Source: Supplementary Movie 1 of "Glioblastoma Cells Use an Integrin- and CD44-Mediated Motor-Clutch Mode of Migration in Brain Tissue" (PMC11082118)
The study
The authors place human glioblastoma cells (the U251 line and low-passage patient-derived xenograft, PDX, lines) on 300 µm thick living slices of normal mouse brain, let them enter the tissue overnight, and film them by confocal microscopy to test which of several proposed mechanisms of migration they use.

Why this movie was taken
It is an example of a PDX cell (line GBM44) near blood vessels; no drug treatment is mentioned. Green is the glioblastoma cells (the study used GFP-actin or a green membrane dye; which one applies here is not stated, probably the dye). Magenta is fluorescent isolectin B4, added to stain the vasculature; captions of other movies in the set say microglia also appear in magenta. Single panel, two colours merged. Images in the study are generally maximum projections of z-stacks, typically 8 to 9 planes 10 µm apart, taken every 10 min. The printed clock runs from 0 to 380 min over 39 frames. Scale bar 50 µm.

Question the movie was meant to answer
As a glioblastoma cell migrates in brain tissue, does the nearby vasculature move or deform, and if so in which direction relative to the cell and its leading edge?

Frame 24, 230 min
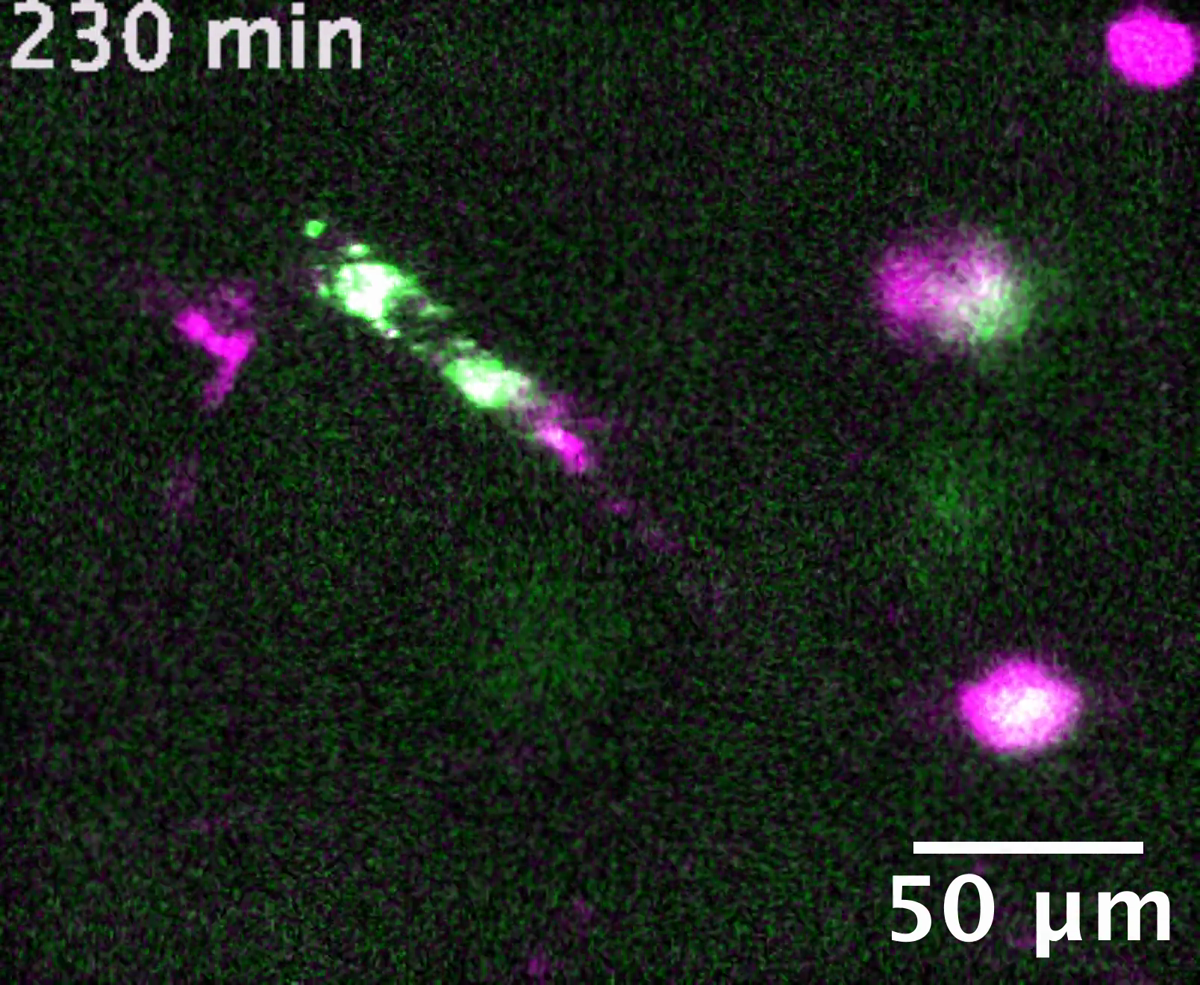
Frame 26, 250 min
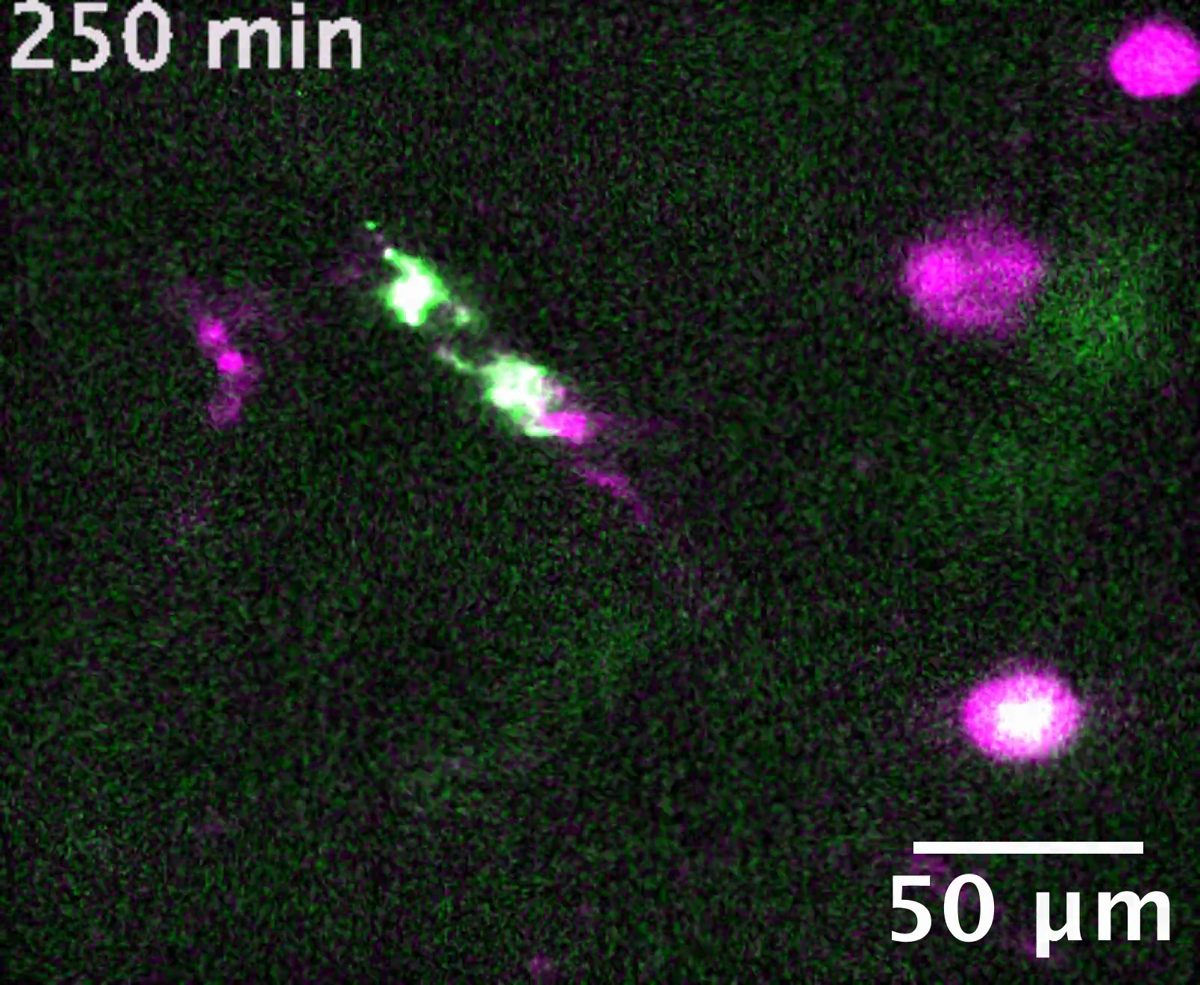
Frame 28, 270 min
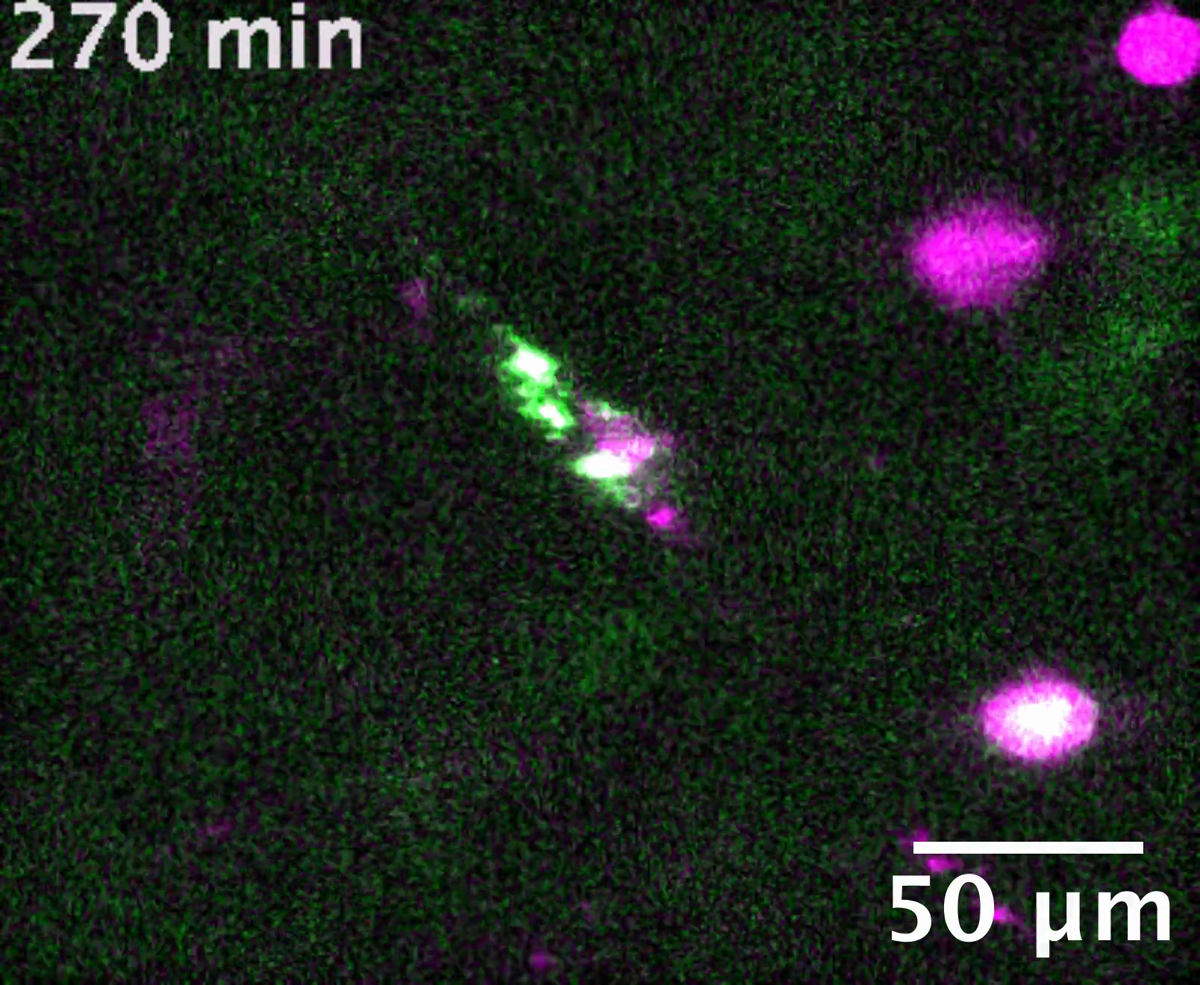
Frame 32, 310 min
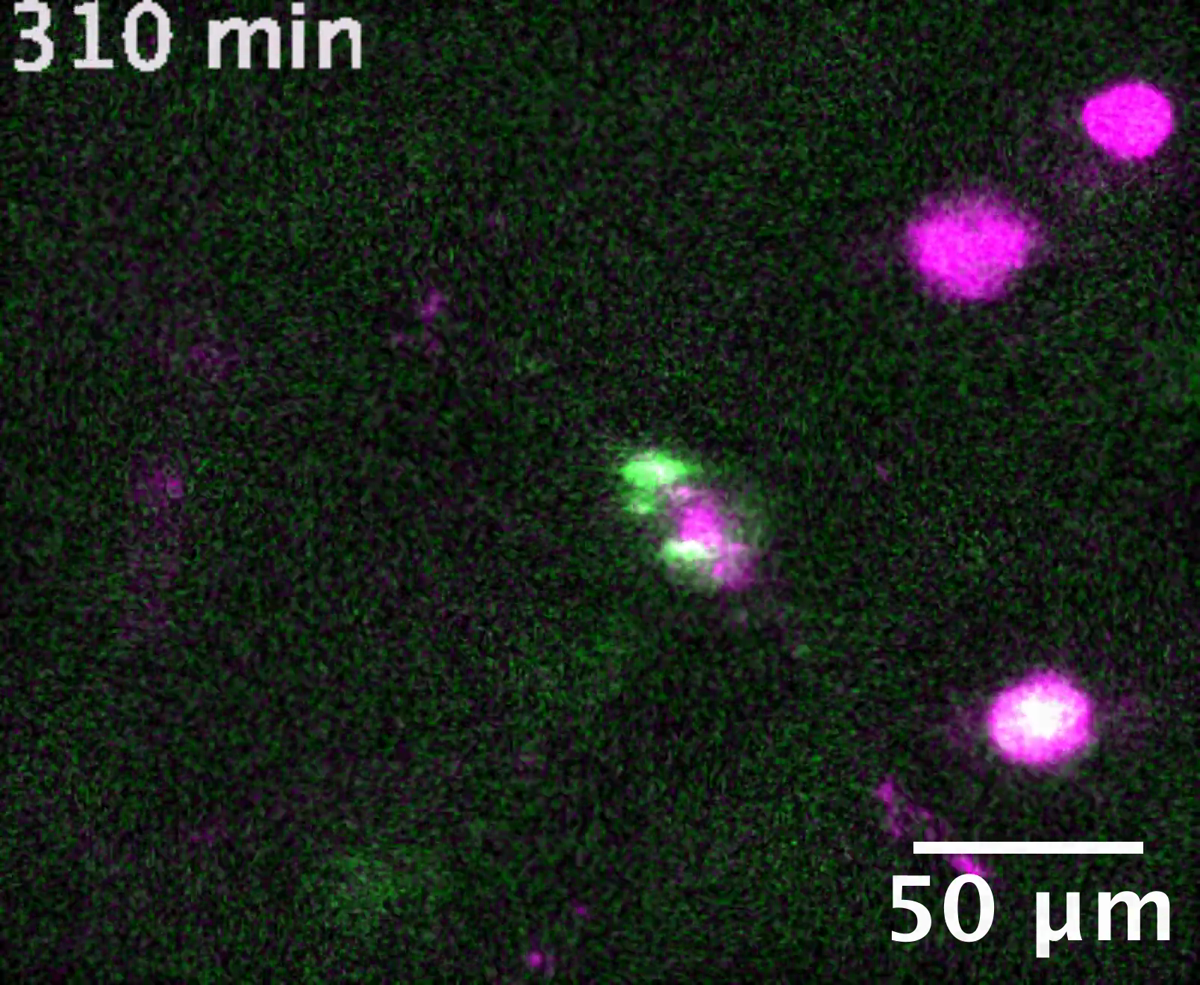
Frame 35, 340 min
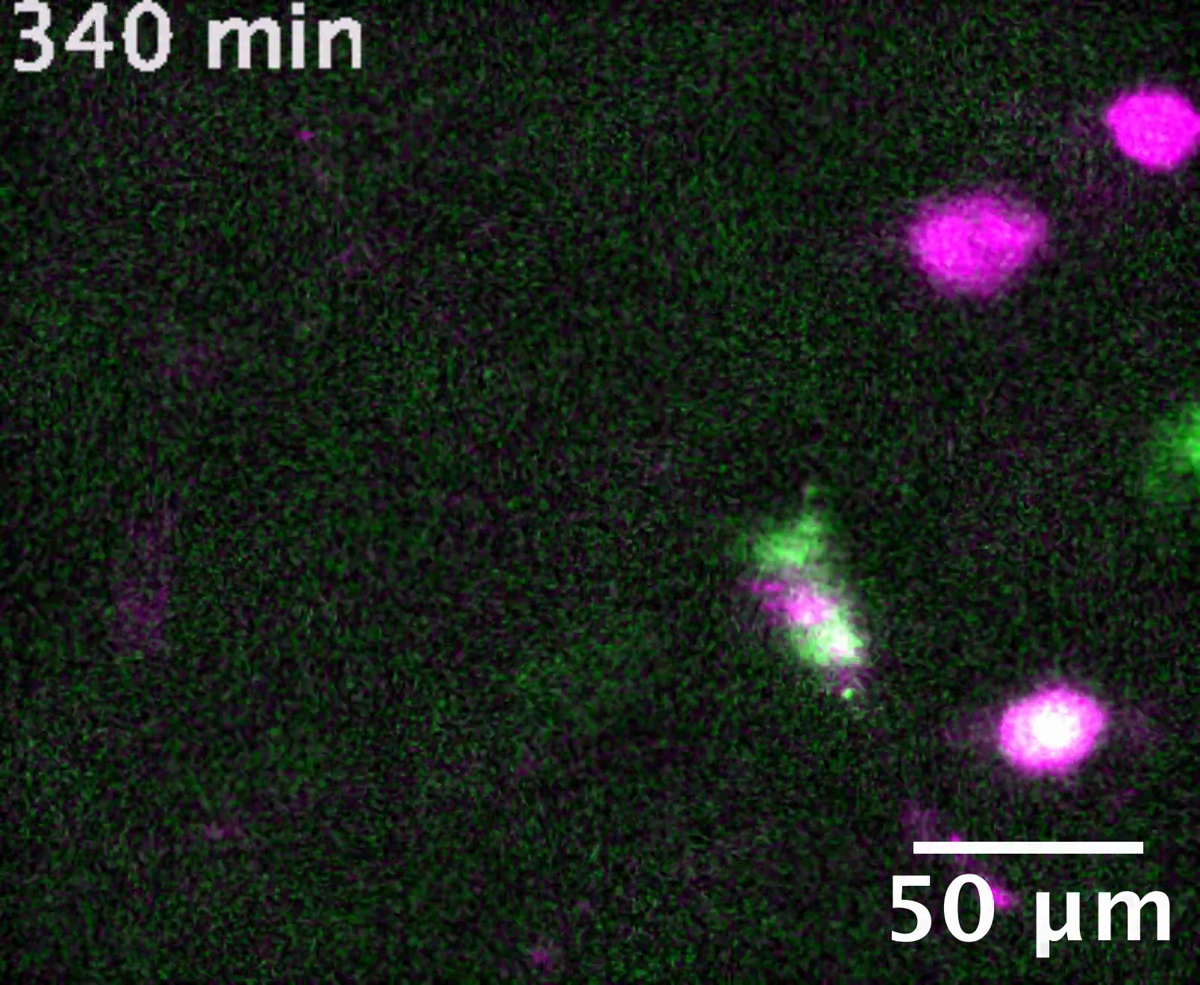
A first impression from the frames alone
Structures ahead of and behind the cell move inward together, then outward together during a surge. Seen: at 260-290 min a small isolectin fragment behind the cell follows it forward by roughly 10 µm while the strand ahead moves toward it. At 320-330 min the cell jumps forward, the strand ahead shifts back by several µm and the rear fragment moves away by roughly 25 µm, going farther by 340 min. A small isolectin speck near the bottom edge stays almost fixed from about 250 to 380 min, which argues against lateral drift. Inference: this resembles a contractile force dipole that loads both ends and then fails, with both tethers recoiling. It would make the 320-340 min retreat of the front strand a release event and not a push. Active extension against both sides would give the same outward signs. The notes treat these movements separately, but their shared timing is the informative feature.

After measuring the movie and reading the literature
Tissue rebounds on both sides of lunging cell
In one event in one film, a brain tumour cell crawling through living brain tissue lunges about 20 µm in 10 minutes while a labelled fragment behind it moves back about 25 µm and a labelled strand ahead moves away by 5 to 9 µm, which fits, but does not prove, a rear attachment giving way.

This rests on one event in one cell, and the one comparable event in the other movies did not repeat it. Faster imaging, cutting of the rear link and myosin inhibition would be needed to show cause; none can be done on these files.

A glioblastoma cell crawling through a brain slice draws in an isolectin-labelled strand ahead while a small isolectin fragment trails behind. The first reader saw both move toward the cell, then both away when the cell surged. The surge is real: the cell centroid moves 19.7 µm at 320-330 min, against 6-7 µm in neighbouring intervals, and in the same interval the rear fragment goes back 25.5 µm. The strand, still at 300-320 min, moves out by 5.6 µm at 330 and 8.8 µm at 340; 3.5 and 5.1 µm remain after subtracting a neighbouring body that moves the same way. The inward phase is weaker than described: the two ends move in together only at 270-280 min.

I favour release of a rear attachment (60%). A faint green link between fragment and cell exceeds random lines in 5 of 6 frames before the jump and in none of 2 after. With the rear free the cell would move forward and tension ahead would fall, letting the strand relax; I give that last step 35%. The visible cell front is at least 26 µm from the strand, so a push by the bright body is unlikely. Force, failure and order are inferred. Failure at both ends cannot be told from failure at the rear alone.

Several measurements go against this reading. The bright body shortened from 51 to 35 µm before the lunge. The strand had stopped moving in 20 min earlier and does not clearly recover afterwards. An untethered isolectin body at the left moves about 10 µm in one frame, so the rear fragment may be a motile microglial process. In movie 2 a rear detachment is followed by slow relaxation of a rear spot and no retreat of the node ahead. Movies 3 and 4 show no such release; 5 and 6 could not be tested.

The source paper predicts rear relaxation with continued pulling in front. Its stills of this movie end at 300 min and its kymograph follows another strand. Front pulling with rear relaxation in glioma brain slices was published in 2019, and lunges with forward and rearward recoil in fibre matrices the same year. What is left is a single, probable in-tissue example, useful as a warning that outward motion at a leading edge need not be a push.

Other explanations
1. Autonomous motion of a microglial or vascular process at the rear, coincident with the lunge (25%). FOR: other movies' captions name microglia in magenta; the left isolectin body moves away steadily with no visible tether and by about 10 µm at 330-340. AGAINST: a green link joins fragment and cell above chance and is gone after the jump; the largest rear step falls in the lunge interval, about 1 in 7 by chance over the 7 tracked steps.

2. Local tissue motion or a focus or projection change for the front part (15-20%). FOR: the neighbouring body moves the same way by about 2 µm per step; focus seems to change at 250-260 min, when the left body dims from 229 to 54. AGAINST: 5.1 µm remains after subtraction, and the rear moves the opposite way.

3. Front clutch failure by itself, with an unrelated rear event (10-15%). FOR: the front link is also lost by 340. AGAINST: loss of front grip should not give a forward lunge; the front link is still present at 330, when the strand has already moved back.

4. Active pushing or protrusion at both ends (8%). AGAINST: no visible contact with the strand; the cell moves away from the rear fragment as it recoils; rear link lost. A thin unlabelled or dim protrusion is not excluded.

5. A dipole with both adhesions failing together, as the first reader proposed: not separable from rear failure alone at 10-min sampling.

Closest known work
NEAREST: PMC6414652 (opened at passages; slingshot migration). Same: stretch, trailing-edge failure, sudden recoil with a cell jump, forward and rearward bead displacement emanating from the former trailing edge. Differs: synthetic fibre matrices and collagen gels; the passages read do not describe a tethered structure ahead of the leading edge retreating.

PMC6818150 (opened at passages; Liu et al. 2019): U251 cells in mouse brain slices pull vessels at the front and the vessel relaxes at the rear, mean 3.8 nm/s; 2 of 8 cells were scored as pushing at the front. Same: preparation and signs for most cells. Differs: no abrupt paired event described in the passages read.

PMC11082118 (source, opened): front pulling, rear relaxation predicted.

PMC6863396 (search summary only): rear retraction and membrane tension, background.

LEFT AS NEW: one example in brain tissue of outward motion ahead of a glioblastoma cell at the moment of rear recoil and lunge.

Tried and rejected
Uniform drift as the whole cause: rejected by opposite signs and nearly fixed references, with local motion near the strand remaining. Direct push by the visible cell front: unlikely given the 26-45 µm gap. Link signals as chance: tested against random lines and above chance before the jump, except the rear green signal at 280 min. My earlier statement that the strand is pulled in again after 340 min: withdrawn; the re-measured position stays 6-9 µm out raw. First cell segmentation: included other objects, front and rear values discarded. Automatic lunge search in movies 5 and 6: nearest-blob linking failed, so it counts neither way. Exponential recoil fit: not attempted, too few points. Simultaneous failure of both adhesions: not separable.

